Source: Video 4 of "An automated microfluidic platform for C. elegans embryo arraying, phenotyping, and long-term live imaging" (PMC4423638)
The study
The authors build a transparent PDMS chip on a glass coverslip in which C. elegans worms are cultured and their naturally laid embryos are handled by liquid flow alone, with no valves inside the chip, and then imaged during development.

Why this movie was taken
It is part of the description of how the chip is operated. A worm culture chamber is bordered by an "embryo transfer filter" made of microchannels; the chip also has an embryo-incubator array, a serpentine channel whose neighbouring branches are connected by small compartments (micro-incubators, about 35 µm wide and 38 µm long). M9 buffer is pushed through the chip, typically at 200 nL/s for this step. One embryo is filmed in brightfield, with no fluorescent marker; dark lines are channel walls. It is a single panel, and the field of view does not stay on one part of the chip. Strain and frame interval are not stated. Scale bar 50 µm.

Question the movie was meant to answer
How does an embryo behave in the chip's channels under buffer flow, and where does it go?

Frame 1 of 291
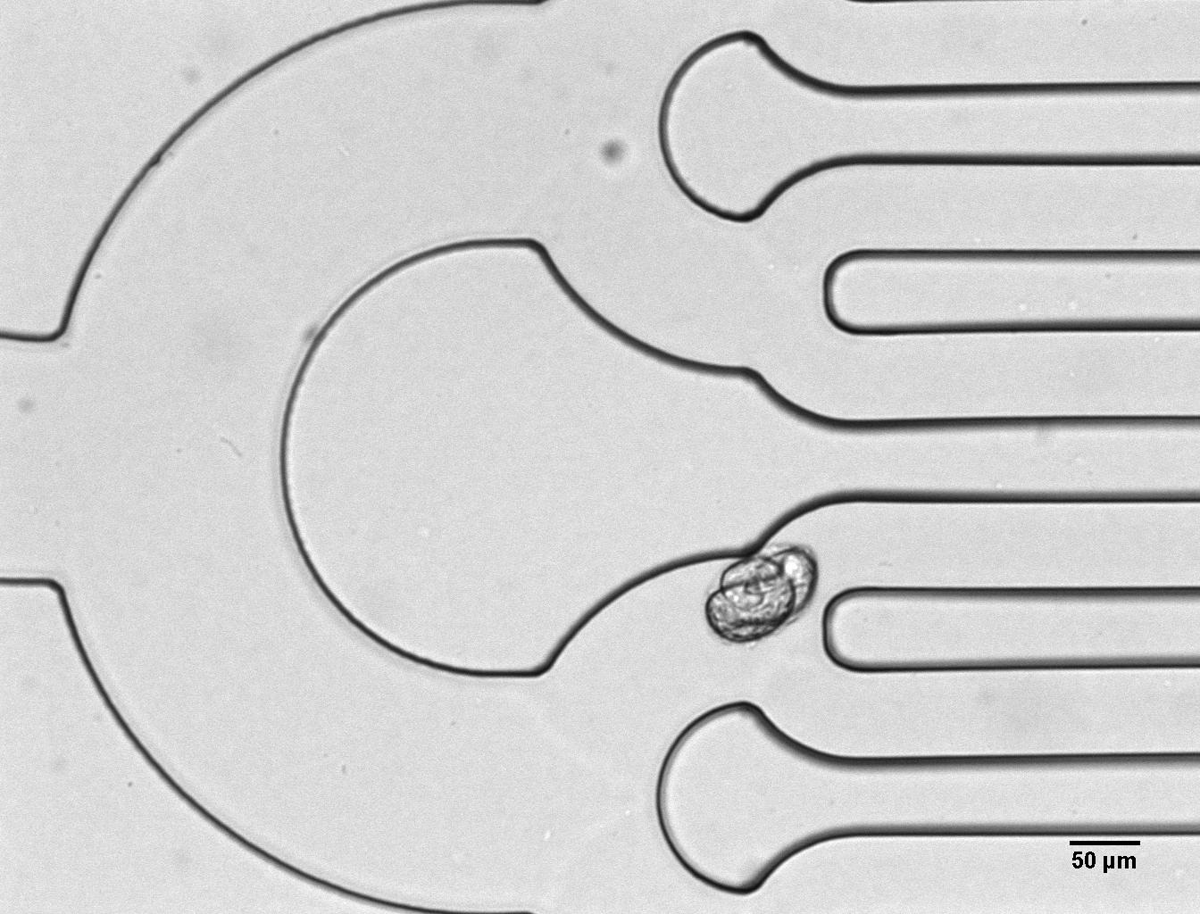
A *C. elegans* embryo is a self-contained system: the body develops from its own yolk inside a stiff, chitin-containing eggshell, with a permeability barrier beneath that shields it from the medium (PMC5603424). In other work, laid eggs are about 50 by 30 µm. Contraction of the epidermis begins to lengthen the body, and from about 1.7-fold working muscle is also needed to reach about fourfold (PMC11189629), so the body folds inside the shell and twitches as it does so. An enclosed embryo cannot swim, so where it goes depends on M9 flow, shell size and stiffness, and contact with the walls. The movie tests whether flow alone can carry it along the chip and settle it.

Here the object sits where a curved channel, passing around a rounded pillar, meets narrower parallel channels. It touches the pillar's edge beside the mouth of one of them, and one frame cannot show whether it is stuck or passing, or which way. Unstained contrast reveals overlapping curved outlines with granular interiors, rather than one smooth oval of small cells. That suggests a late, elongated, folded embryo. By the scale bar, however, the object spans roughly 80–100 µm, large for one egg, so two overlapping eggs or a larva partly out of its shell are also possible. Movement of the body independent of its outline, or separation of the parts, would distinguish these.

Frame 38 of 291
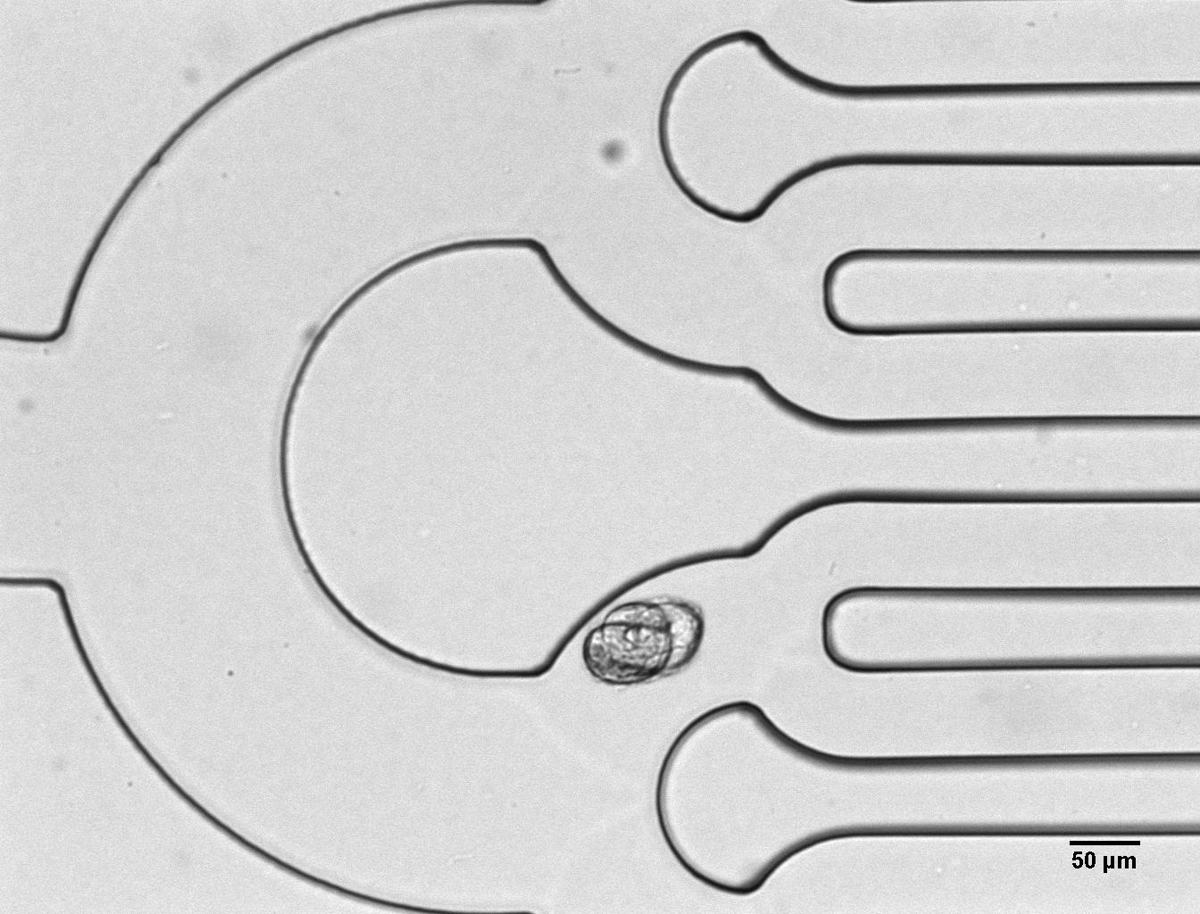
M9 flow is carrying the embryo freely: it was not stuck at the pillar. It slips off the corner, slowly at first and then at a fairly even pace of about 0.03 egg length per frame, and travels about one egg length along the pillar's concave side, away from the narrow parallel channels and toward the wide curved one. It has probably just come out of those channels, which may be the transfer filter.

As it travels close to the wall, its long axis swings by a few tens of degrees, as expected for a passive body in flow that is slower beside the wall. The overall outline holds its shape, consistent with a stiff shell.

All parts travel together, so two loosely touching eggs now look less likely, though adhering eggs remain possible. The inner curved outlines shift relative to one another; rolling of a folded body or twitching inside the shell could both do this.

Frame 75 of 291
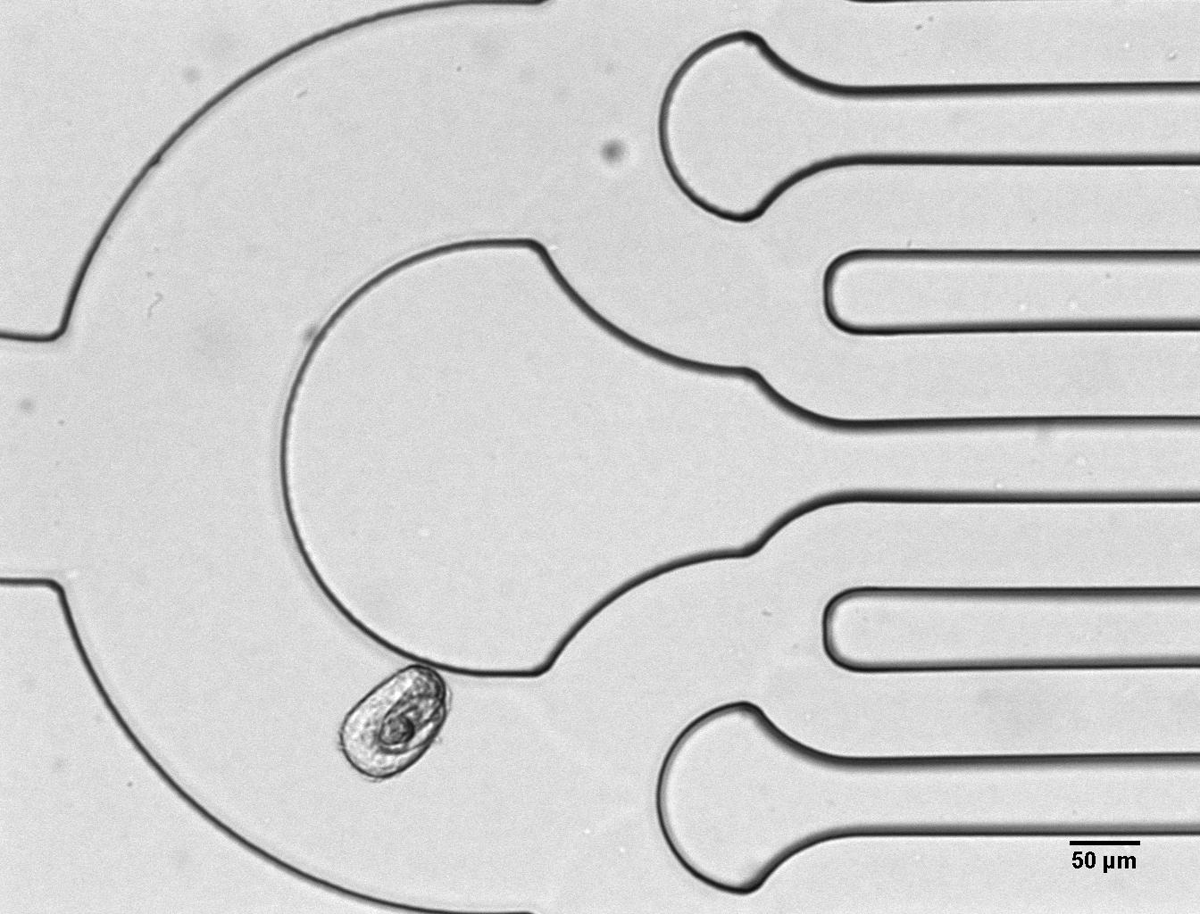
The embryo is still passive cargo, now turning as the M9 carries it about two egg lengths around the pillar. It moves slowly up to the corner, faster past it, then slightly slower with one end against the convex wall. The long axis sweeps through well over 100° and its ends swap, so the formerly trailing end now leads. Flow is slower beside the wall, so the outer end is probably swept ahead while the wall-side end lags, with contact friction perhaps adding to the turn.

Rotation exposes two side-by-side body limbs separated by a cleft, then a loop-like profile, all within one continuous oval: a single elongated embryo folded in its shell. This makes adhering eggs or a partly hatched larva unlikely. The oval's proportions are those of a normal egg, so the large apparent size may reflect a scale-bar error, and earlier distances need caution. The shell does not visibly deform. Rolling could explain the changing body profile, so twitching remains unproven.

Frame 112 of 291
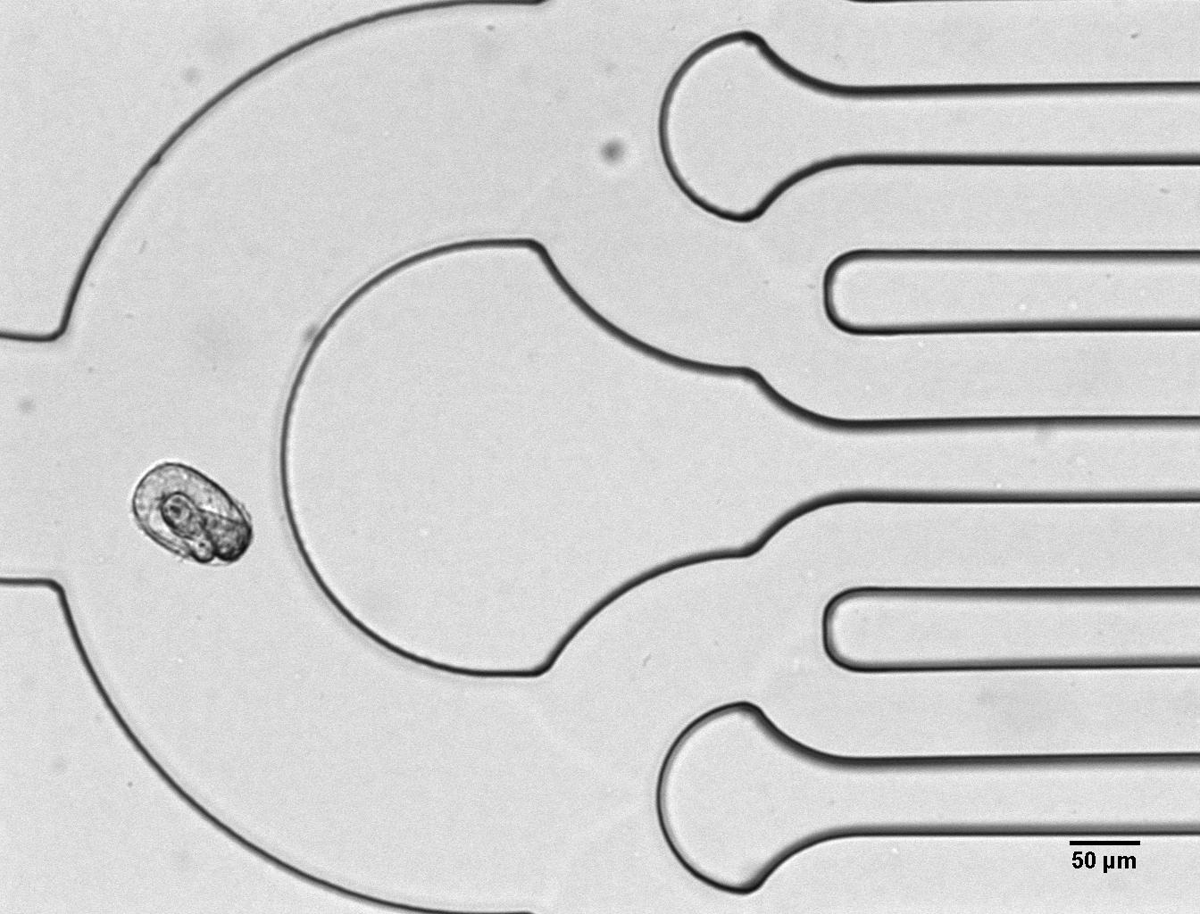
M9 flow is now carrying the embryo off the pillar toward the mouth of the single channel where the two curved arms join. It covers a little over two egg lengths, slowing from fastest at the start to roughly half that pace. The streams probably merge and turn toward the outlet here, and the flow is likely slowest near the pillar's apex.

While one end hugs the pillar, the free end sweeps ahead and the long axis turns by about 90°. Once a gap opens, turning nearly stops and the embryo drifts with that end leading. This supports the earlier idea that shear near the wall, perhaps with contact friction, drives the rotation.

The body inside keeps changing even after that: the central coil becomes a straighter limb, and two rounded lobes push out at the trailing end. The channel walls stay equally sharp, so a focus shift is not the cause, and small tags of debris stay at the same place on the shell's edge, so the egg is rolling little if at all. Movement of the body inside its shell, as when embryonic muscle twitches, is therefore the better explanation, although a small roll about the long axis cannot be excluded.

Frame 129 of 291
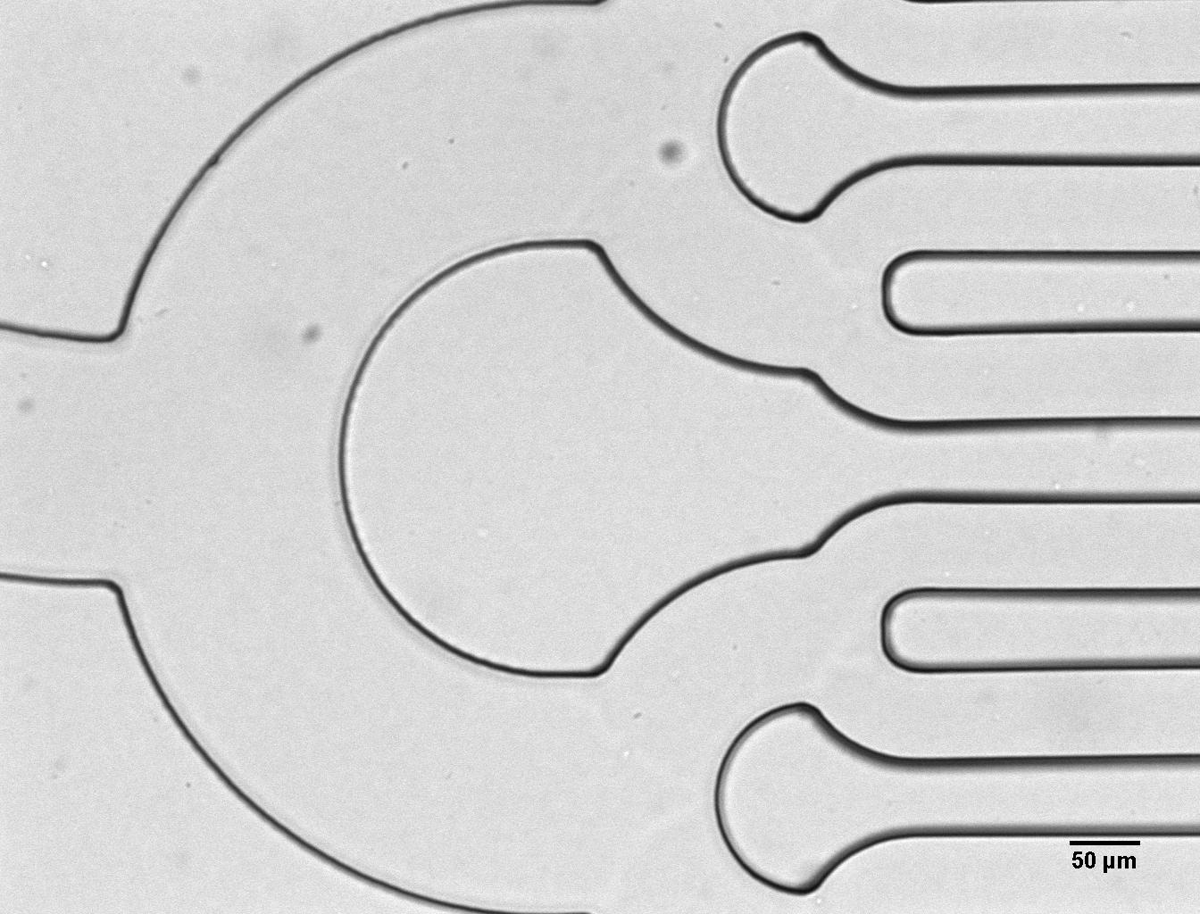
M9 flow now sweeps the embryo out through the single channel where the two arms join. It starts at a crawl near the pillar's apex, at about 0.05 egg length per frame, then speeds up roughly sixfold relative to the walls and is still gaining speed as most of its length passes the mouth. Fine debris upstream shows no comparable surge, so the acceleration comes from the place rather than the pump. This supports the slow zone proposed earlier: opposing streams probably stall there, then merge, so the channel carries the combined flow.

The embryo also drifts to the channel's midline, and its long axis turns only about 15° toward the channel direction, as expected when converging streams stretch the fluid and align an elongated body. The broad end leads.

Inside the shell, the central coil and paired trailing lobes stay recognizable, changing only modestly while the embryo turns little. A quiet spell like this does not say whether the larger changes before it came from rolling or from twitching.

The view has begun shifting toward the exit, but the embryo outruns it and is gone from sight; no capture is seen yet.

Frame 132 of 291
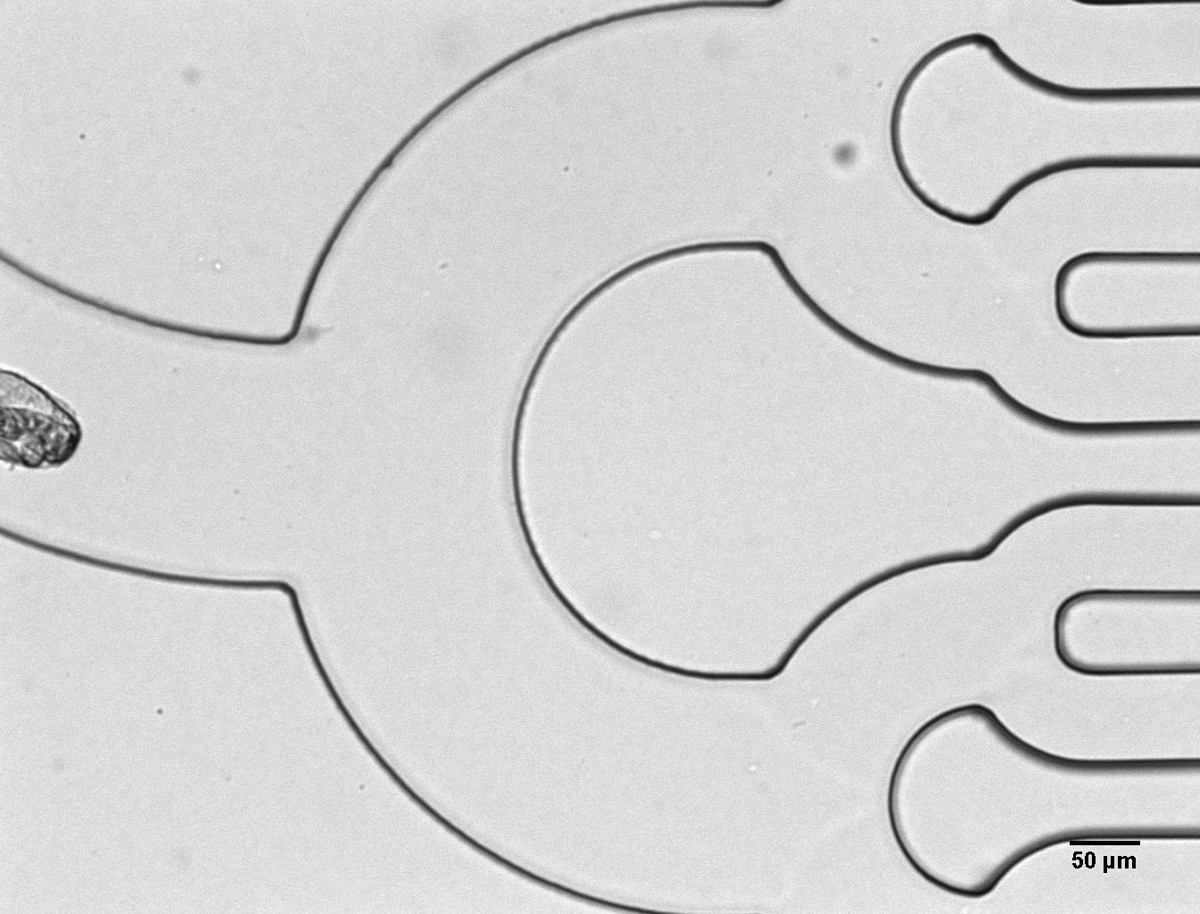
M9 flow is still carrying the embryo down the merged outlet channel, with no sign of arrest or capture. Its reappearance comes from the view overtaking it, not from the embryo coming back: measured from the channel's mouth, its trailing end moves farther downstream, at a nearly steady pace of roughly a fifth of an egg length per frame over the frames where it can be seen. That fits one channel carrying a constant combined flow, without the stalling seen at the pillar's apex.

The embryo stays close to the midline, clear of both walls, where shear is weak and wall contact cannot turn it. The visible end appears tilted along the channel, which is starting to curve.

The shell's end remains smoothly rounded. Inside, the dark rounded lobes lie to one side and paler material to the other, probably folded body beside a differently textured region or fluid-filled space. With only the trailing end in view, twitching cannot be judged.

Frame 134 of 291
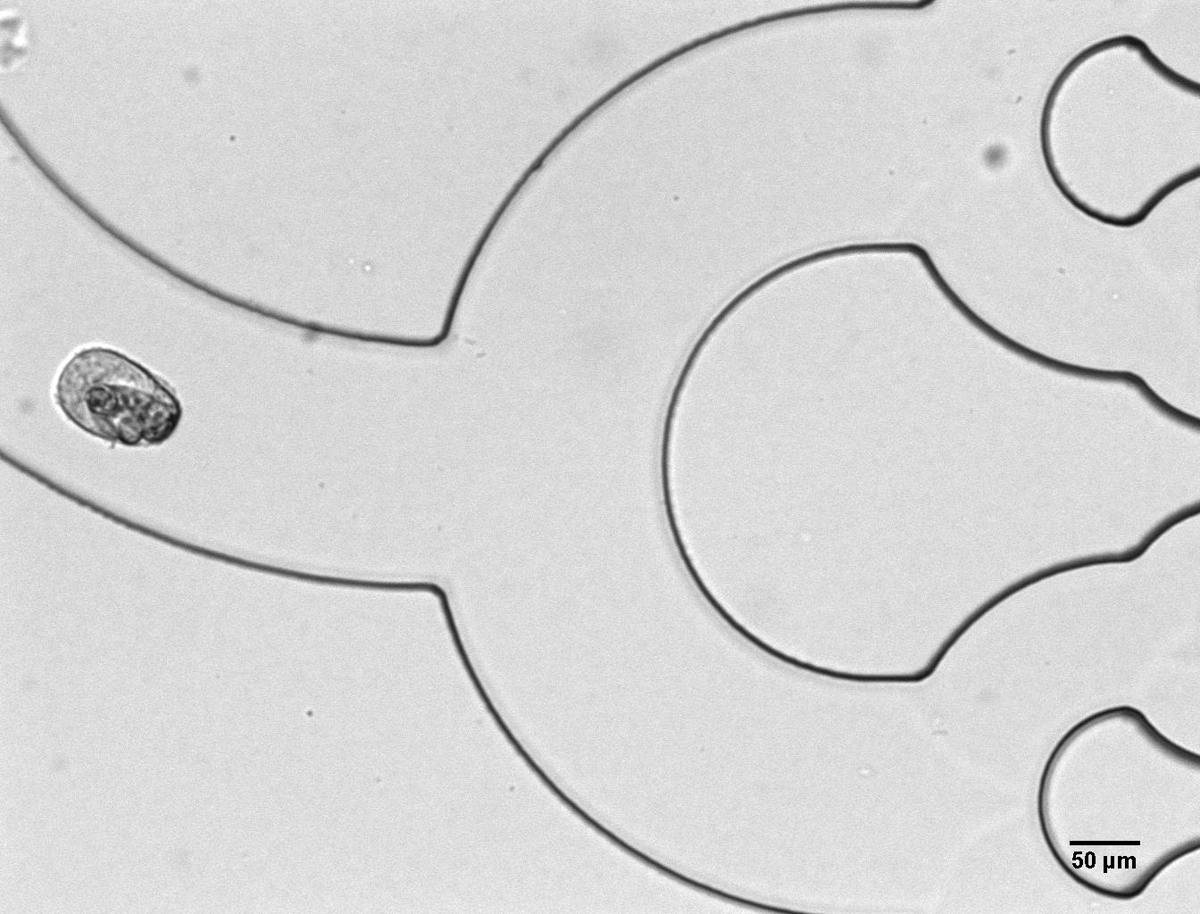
M9 flow keeps carrying the embryo downstream at an unchanged pace of about a fifth of an egg length per frame, measured from the channel's mouth. The embryo is still near the midline and follows the bend with its long axis roughly along the channel and its broad end leading. This is passive transport; nothing brakes it or holds it.

The whole egg is visible again, and its intact, smooth oval shell shows no deformation. A tiny projection on the shell's side, probably adhering debris, keeps its place relative to the trailing end, so the egg is not rolling appreciably. The body profile inside also stays the same, but two steps are too brief to say whether the embryo moves by itself; the fixed mark does make it possible to tell rolling from movement inside.

The paler leading region looks granular, with faint curved outlines. Tissue is therefore likelier there than the fluid-filled space suggested earlier, perhaps another body fold beside a darker one rich in gut granules.

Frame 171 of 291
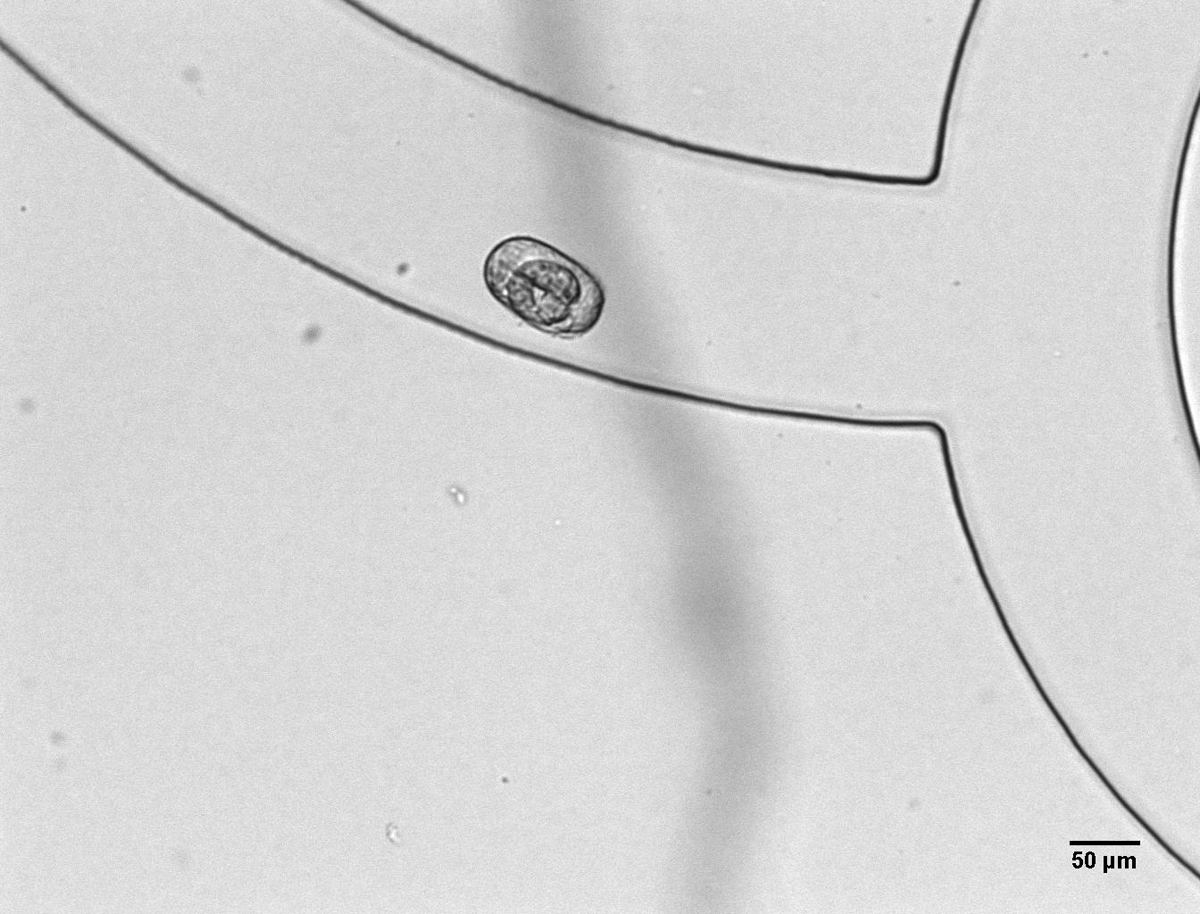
M9 flow carries the embryo through a second junction, so the channel earlier called the outlet is one arm of a converging network, probably collecting flow from many parallel channels. The embryo keeps nearly its earlier pace along this arm, about 0.2 egg length per frame, rounds the inner corner with one end touching or almost touching it, and enters the next single channel. There it reaches about 0.35, as expected if two similar streams join in a channel of equal width.

The corner also turns the embryo: its long axis tilts, briefly lies across the channel, and keeps turning the same way, about 150° in all, so the formerly leading broad end is left behind. The wall-side end lags while the outer end is swept ahead, supporting the earlier shear explanation.

The folded body changes its profile before the corner, in midchannel: the notched trailing lobes give way to one rounded end that sweeps across the interior. The debris mark on the shell meanwhile keeps its place, so rolling is a poor explanation and movement of the body inside the shell a better one, with slow drift of focus as a caution. The view then blurs and is refocused at the corner, where two side-by-side limbs and later a central loop appear; there rolling and movement cannot be separated. The shell stays undeformed, and the embryo is not captured.

